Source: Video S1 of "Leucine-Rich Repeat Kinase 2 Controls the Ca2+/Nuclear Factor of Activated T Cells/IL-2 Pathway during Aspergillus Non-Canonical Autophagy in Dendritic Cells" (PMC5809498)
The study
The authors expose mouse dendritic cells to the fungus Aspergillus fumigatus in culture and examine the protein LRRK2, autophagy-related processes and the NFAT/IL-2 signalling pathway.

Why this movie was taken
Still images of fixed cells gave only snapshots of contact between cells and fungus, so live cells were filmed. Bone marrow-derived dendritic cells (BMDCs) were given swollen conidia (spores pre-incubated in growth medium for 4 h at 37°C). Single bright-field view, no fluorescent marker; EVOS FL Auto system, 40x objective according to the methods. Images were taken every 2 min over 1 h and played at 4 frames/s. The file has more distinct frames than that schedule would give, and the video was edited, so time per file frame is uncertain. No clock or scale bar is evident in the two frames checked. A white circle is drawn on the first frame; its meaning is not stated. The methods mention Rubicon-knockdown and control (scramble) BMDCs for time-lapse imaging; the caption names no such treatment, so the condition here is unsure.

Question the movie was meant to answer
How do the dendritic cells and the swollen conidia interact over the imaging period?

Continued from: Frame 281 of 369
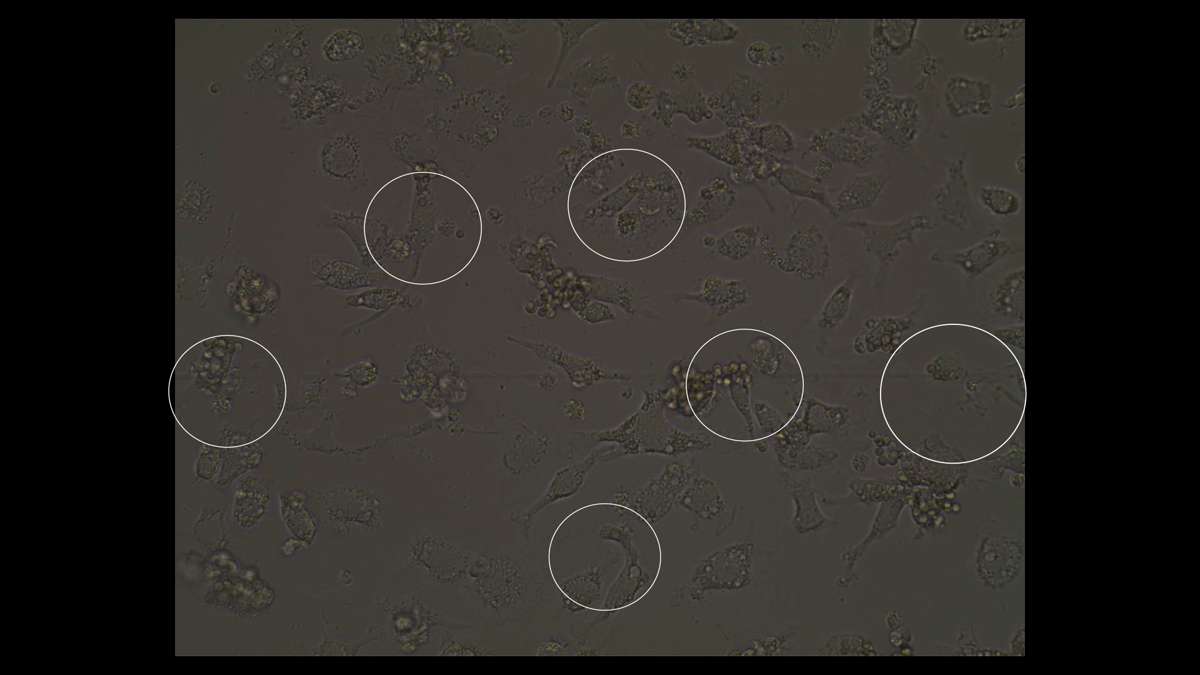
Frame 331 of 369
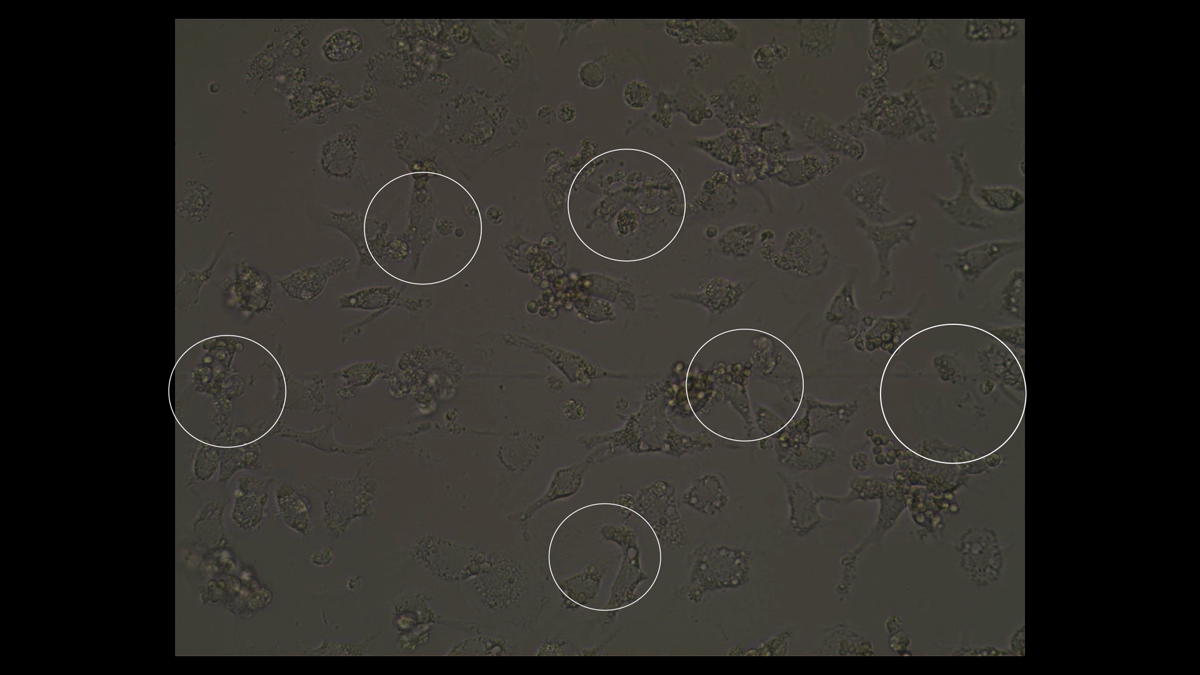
Dendritic cells keep converging on fungus that neighbours already hold. At the central chain, the newcomer's tip gathers the outer spores into a compact bunch over its front, so it is reshaping the aggregate, probably by traction. At the free trio gripped earlier, a second cell comes up on the opposite side and leaves the spores wedged between two cell margins, all three still visible. Next to the ten-spore cluster, a spindle-shaped cell broadens toward the spores, while a three-armed cell's arm stops about two spore diameters short, ending in a thin, curved ruffle rather than a germ tube. Spore cues, signals from the loaded cell or chance could direct these approaches.

The five captured spores pivot into a tilted double row beside thin granular membrane, and another granular cell moves in close by. Their outlines remain distinct, leaving internalisation unresolved. The spore taken into the curved lobe does not reappear outside it.

At the small bunch gripped from two sides, spores now line up within the mouth of the cell's process, consistent with entry one after another, though not proof of it.

Elsewhere, a small granular body with a tail touches one dendritic cell's pole and then moves away. It had travelled there as a separate body, so it is probably a small motile cell rather than a fragment just shed. No germ tubes are evident.

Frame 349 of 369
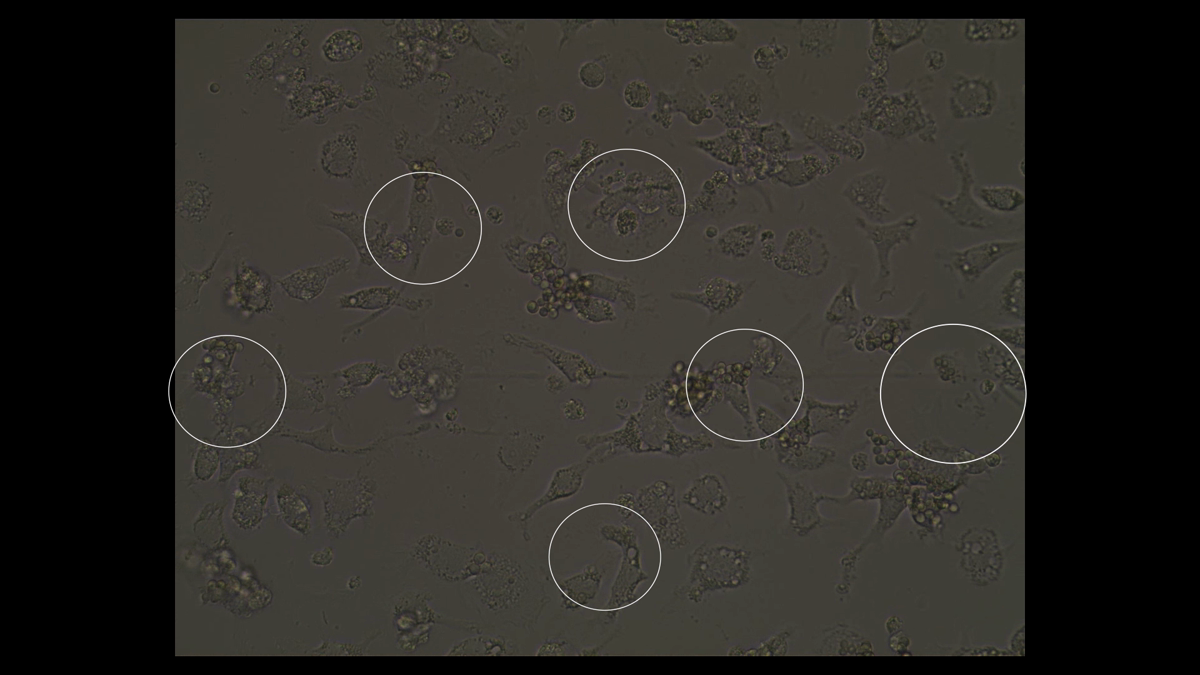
The dendritic cells and conidia do not change here. The movie's last camera image is simply held on screen, so the stillness does not mean that motility has stopped.

The held state shows how far the encounter has gone. Two dendritic cells remain at or close to the central spore chain, two grip the small bunch from opposite sides, two flank the free trio, and the arms reaching toward the ten-spore cluster have not touched it. The five captured spores lie in a tilted double row beside thin granular membrane; their separate outlines fit surface binding or spores inside a thin, spread cell. The single spore taken up by the curved lobe has not reappeared outside, so apparent uptake of single spores contrasts with surface-held groups.

No germ tubes are evident. The dendritic cells could be restraining the fungus, but the spores may simply not have had time to germinate, and the few cell-free spores in view, also without tubes, are too few to serve as a control.

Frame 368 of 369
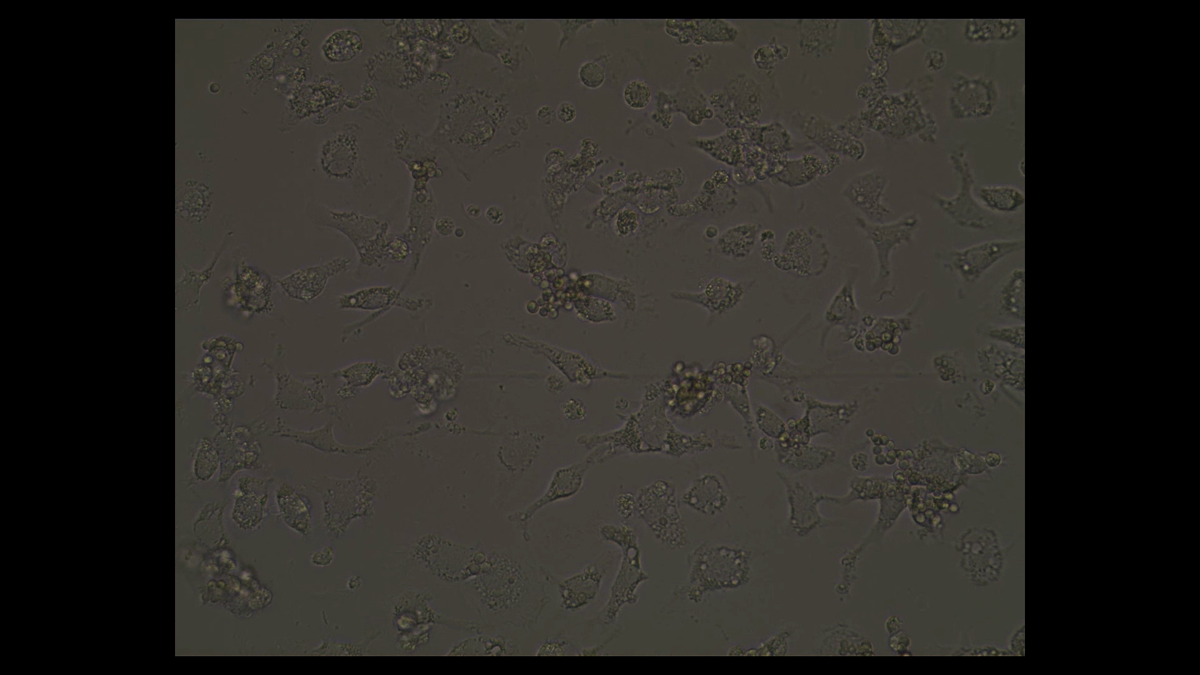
The dendritic cells and conidia do not change in this last interval. Only the authors' circles disappear from the same held image, so the stillness says nothing about whether the cells have settled.

With the circles gone, the end state is clearer. The ten-spore cluster is still seated on its granular cell, with smooth, separate spores along its free edge, so at least part of this cargo looks surface-held. The five captured spores remain in their tilted double row against thin granular membrane, and their uptake stays unresolved.

Over the whole movie, dendritic cells reached spores by crawling and extending membrane, and in two clear cases groups of spores moved toward the capturing cell. Three single spores ended up inside cell outlines, one of them caught passing from outside to inside a lobe, so uptake probably occurred; closed phagosomes cannot be proved in bright field. Groups were mostly held at the surface, often between two cells. No germ tubes are evident. Whether Rubicon, LRRK2 or NFAT was engaged needs markers this view lacks.

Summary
Dendritic cells find swollen conidia by crawling and extending membrane, probably through actin-driven protrusion, then hold, gather and in some cases appear to engulf them. The movie shows 27 successive camera images, each held for 12–13 file frames; at the stated 2 min per image they span about 52 min, though editing leaves this uncertain. The view does not drift measurably between images.

At frame 11 many cells already touched spores. Between frames 40 and 52 a thin cell near the edge gathered about eight spores into a row at its margin, moving them two to three spore diameters. By frames 78–103 a second cell had joined the first on a small bunch. The five isolated spores stayed uncaptured through frame 146; at frame 179 they jumped about two diameters toward a ruffled cell that had reached them, and by frame 205 a granular lobe lay beside them. Single spores went further: one touched at frame 141 lay inside a cell's outline by frame 192, and another passed from beneath a lobe to inside it between frames 243 and 268. A third, at a cell's margin by frame 14, was probably inside by frames 116–141. By frame 281 a second cell had gripped the central chain. From frame 331 one image is held to the end. No germ tubes were evident.

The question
The movie answers it in good part. The interaction is active, uneven and stepwise: cells reach, touch, sometimes fail to hold, pull spore groups in, and appear to take up single spores. The clearest uptake is the spore under the curved lobe, free at frame 249, indenting the lobe at 261 and enclosed at 274. The clearest transport is the five spores, still at frame 172 and displaced at 185. Groups stayed mostly at the surface, and several were held by two cells.

Bright field cannot prove closed phagosomes, since a spore above or below a thin cell can look enclosed. The unknown knockdown status, uncertain timing and too few cell-free spores prevent conclusions about Rubicon, LRRK2, NFAT or restraint of germination.

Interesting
1. Single spores were taken inside cell outlines within a few images, while groups of three to ten stayed surface-held (frames 141–274 against 205–331). Spore-to-spore adhesion may let one contact gather several spores yet make the cargo too large to close a phagosome around. Confidence is moderate, from three single spores. Inside–outside staining of spores, a membrane dye and spores lacking α-1,3-glucan would test it.

2. Several cells engaged the same cargo: the small bunch from frames 78–103, the central chain at frame 281 and the trio by frame 331. Loaded cells might attract neighbours, or aggregates too large for one cell might be shared. Confidence is low, since crowding could produce this by chance. Tracking cells around loaded cells, bare clumps and inert beads, with chemokine-receptor blockade, would test it.

3. Small granular bodies moved among the cells. One slipped around the five spores and later jumped with them (frames 116–179); another, with a tail, touched a dendritic cell's pole and left (frames 243–331). They may be small motile cells or fragments tethered by thin membrane. Confidence is low. A membrane dye, nuclear and viability stains, and drifting tracer beads would distinguish these.

